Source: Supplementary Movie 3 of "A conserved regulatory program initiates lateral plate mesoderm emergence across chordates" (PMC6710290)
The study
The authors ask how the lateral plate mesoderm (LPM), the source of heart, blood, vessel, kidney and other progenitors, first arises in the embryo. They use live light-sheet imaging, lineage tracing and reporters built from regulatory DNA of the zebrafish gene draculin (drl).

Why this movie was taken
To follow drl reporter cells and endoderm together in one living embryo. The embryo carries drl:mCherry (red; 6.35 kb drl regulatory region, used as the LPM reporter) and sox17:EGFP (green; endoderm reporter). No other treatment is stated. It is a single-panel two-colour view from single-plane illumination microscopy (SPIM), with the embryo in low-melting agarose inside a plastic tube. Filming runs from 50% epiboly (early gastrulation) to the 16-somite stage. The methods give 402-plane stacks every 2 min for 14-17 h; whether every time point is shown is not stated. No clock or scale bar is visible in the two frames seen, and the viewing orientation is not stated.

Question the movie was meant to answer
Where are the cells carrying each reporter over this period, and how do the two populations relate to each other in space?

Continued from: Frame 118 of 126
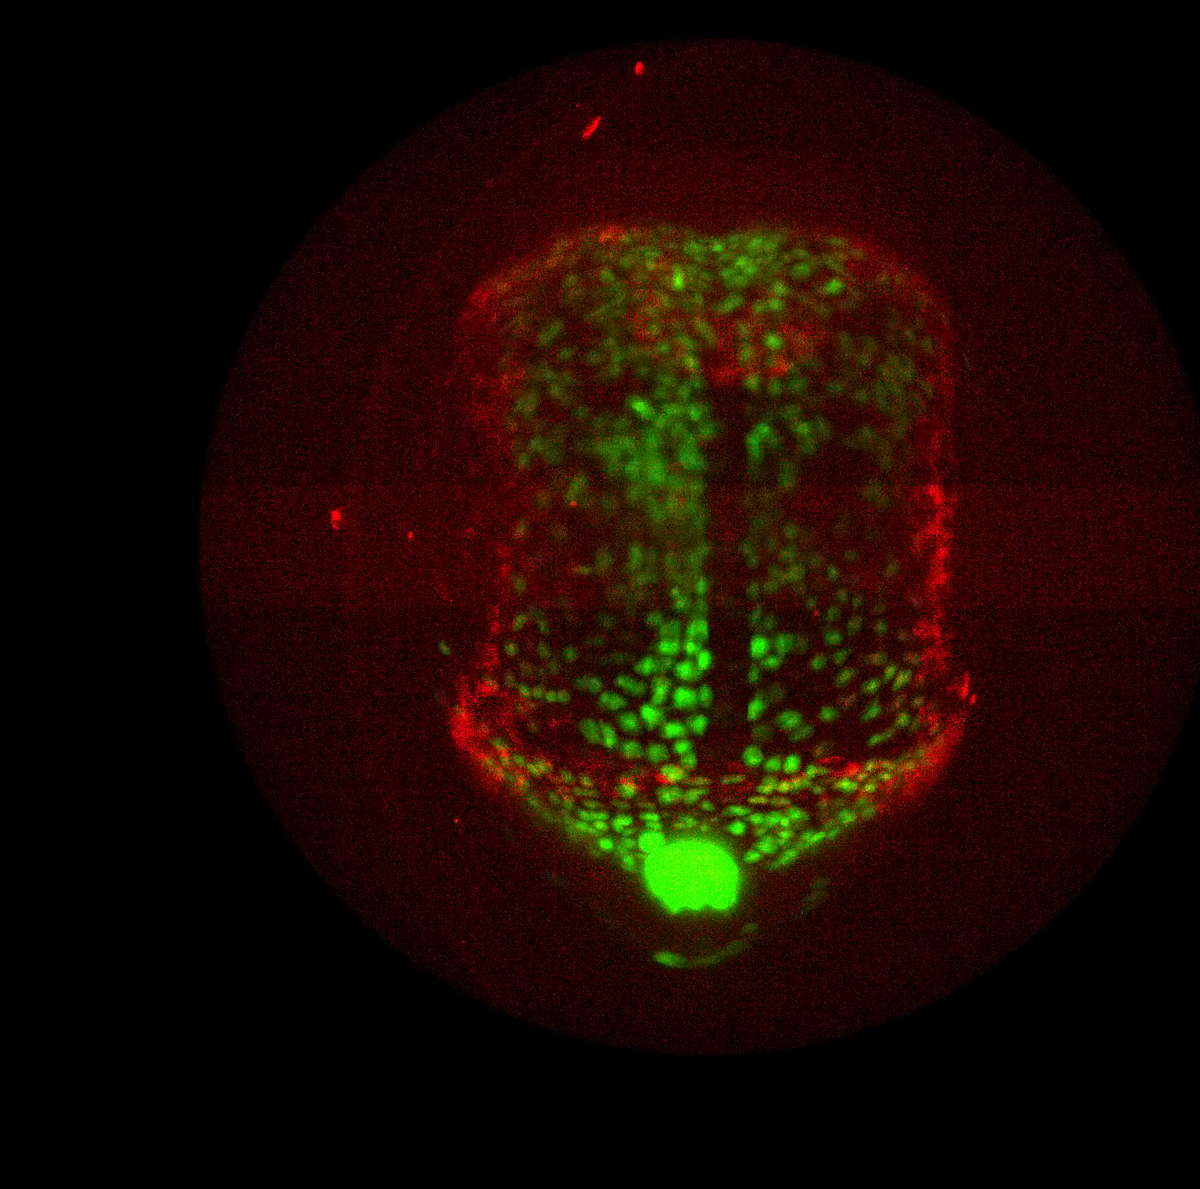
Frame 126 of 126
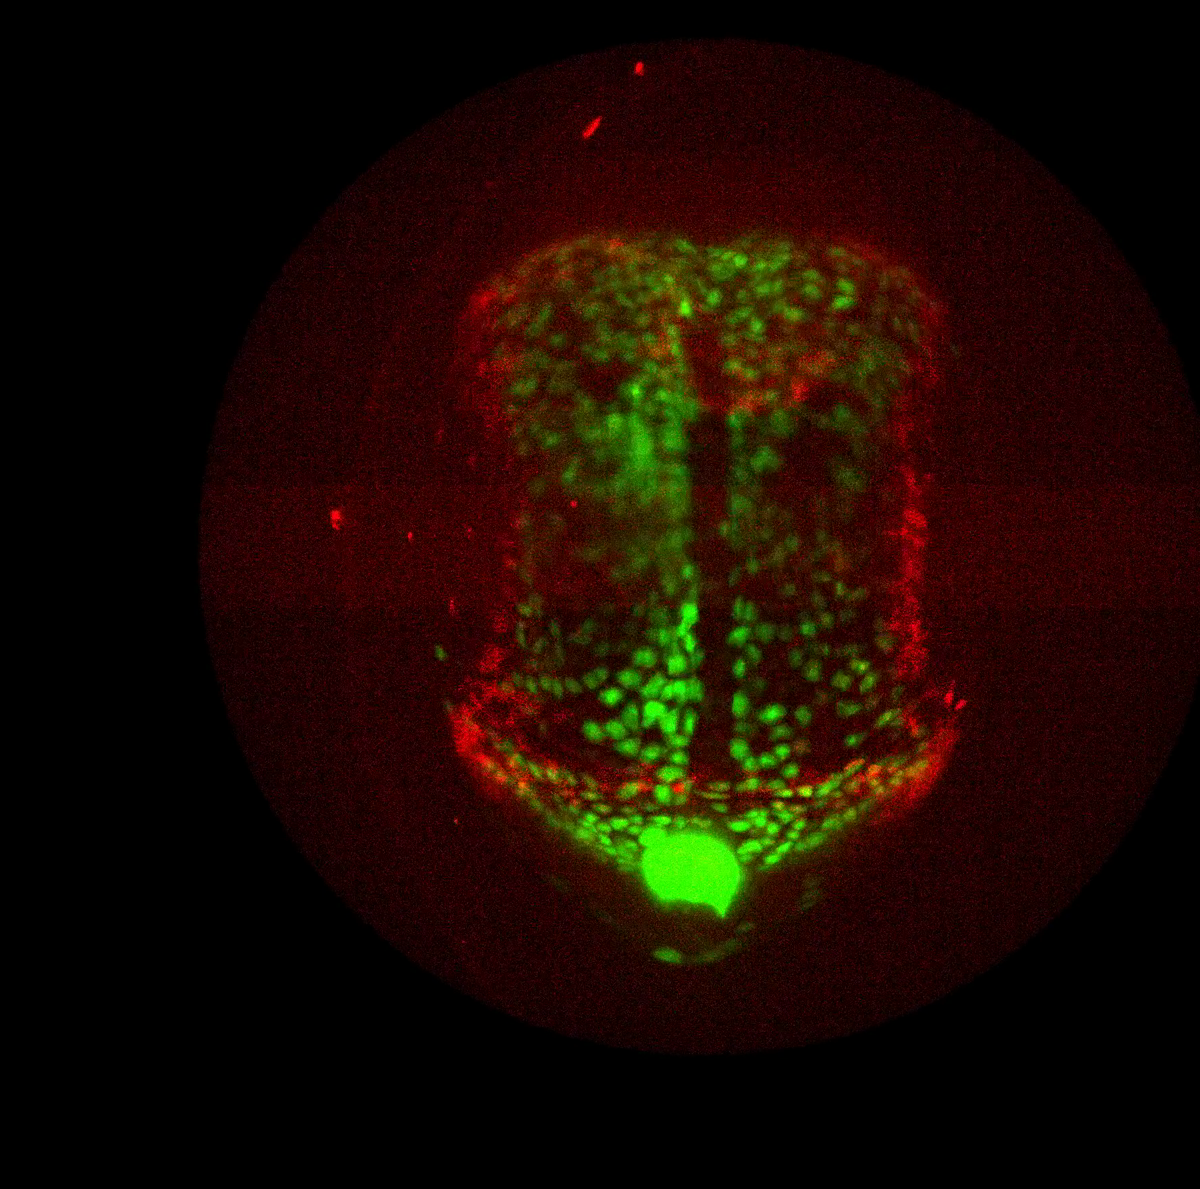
Endoderm and presumptive LPM keep converging. The sox17-poor lane narrows by roughly a sixth along the trunk, as the endoderm row beside the bright drl band shifts farther than the opposite row and the band again moves in farthest. The opposite drl edge creeps inward against the shared drift, so the midline-to-edge distance still shrinks on both sides. Tailward, the row nearer the band becomes closer to single file and some cells bordering the lane look elongated along the axis, as expected beside a narrowing notochord. The anterior drl patch moves tailward over the lane while nearby sox17 cells do not, again favouring far-side projection.

The forerunner knob sinks a little further against the mass but remains a distinct rounded bump, so incorporation is not shown; growing saturated glare may account for part of this. The mass develops a tailward point. With no lumen resolved and drl edges still far apart, this last frame looks earlier than 16 somites.

Overall, drl-rich cells lie mainly lateral to midline-flanking endoderm. Double-signal cells seen dividing in gastrulation show that some cells carry both reporters, but not what they become, and later overlap in projection adds little.

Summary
In this gastrulating zebrafish embryo, endoderm (sox17) and drl-active cells spread over the yolk, then converge into a bilateral body plan. No clock is visible. If every 2-min time point is shown, 126 frames span only about 4 h. The companion panoramic movie of these reporters looks similar from about 7 to 11 hours post fertilisation, so this file appears to end well before 16 somites.

In frames 1-49, sox17 cells go from a sparse arc to a scattered sheet, and the axis extends: a drl-rich tip, probably prechordal mesendoderm, moves from roughly 100° to 170° away from the nearly fixed presumed dorsal forerunner cells. Drl cells also appear around the opposite margin and stream dorsally with endoderm; some double-signal cells divide. In frames 63-77, the embryo turns, extension slows and both populations gather dorsally. In frames 77-94, the embryo also rolls, so near and far faces seem to slide through each other. From frame 94, endoderm borders a sox17-poor lane, probably the notochord region, with drl-rich presumptive LPM along both outer edges. By frame 126 the lane is at least a third narrower and the distance between drl edges has shrunk by about a fifth. The forerunner cells compact, and a stray clump apparently joins them.

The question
The movie answers this partly. Early, the populations overlap. The drl band in frames 1-33 is probably axial rather than LPM, but LPM candidates are then scattered among endoderm. From frame 41 to 77, about two in five sox17 cells carry drl signal, against roughly one in ten spots or fewer beside them. Dividing cells that keep both signals (frames 33-49 and 80-83) show that at least some are truly double-positive; the companion movie also marks such cells.

By frames 94-126, the late arrangement is clear: endoderm flanks the midline and fills the sheets beside it, while drl-rich cells form the outer edges and extend around the tail end. The two domains are neighbours, with mixed signals where they meet. Projection and lasting mCherry prevent this movie from establishing a shared LPM-endoderm origin or the fate of double-positive cells, and turning and rolling obscure the transition in frames 63-94.

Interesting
First, double-signal cells divide into pairs carrying both reporters (two in frames 33-49, another in frames 80-83). Some mesendoderm may activate both programmes before its fate is settled, or retain old mCherry. I am fairly sure the signals share cells, not of their fate. Photoconverting single cells, tracking them in unprojected stacks and probing nascent drl transcripts would test this.

Second, a stray sox17 clump travels along the margin to the presumed forerunner mass, looks joined by frame 94 and is still a distinct knob at frame 126. Adhesion may recover separated cells for Kupffer's vesicle. Contact is likely, but glare could hide a gap and incorporation is not shown. Unsaturated imaging with a membrane marker, then ablating the clump and measuring vesicle size, would test it.

Third, thin, curved sox17 cells or processes lie beyond the forerunner mass from the first frame onward. They could be yolk syncytial layer, which also expresses sox17 (PMC13344959), stretched margin cells or forerunner extensions; I am unsure which. Membrane labelling with enveloping-layer and yolk syncytial markers would identify them.

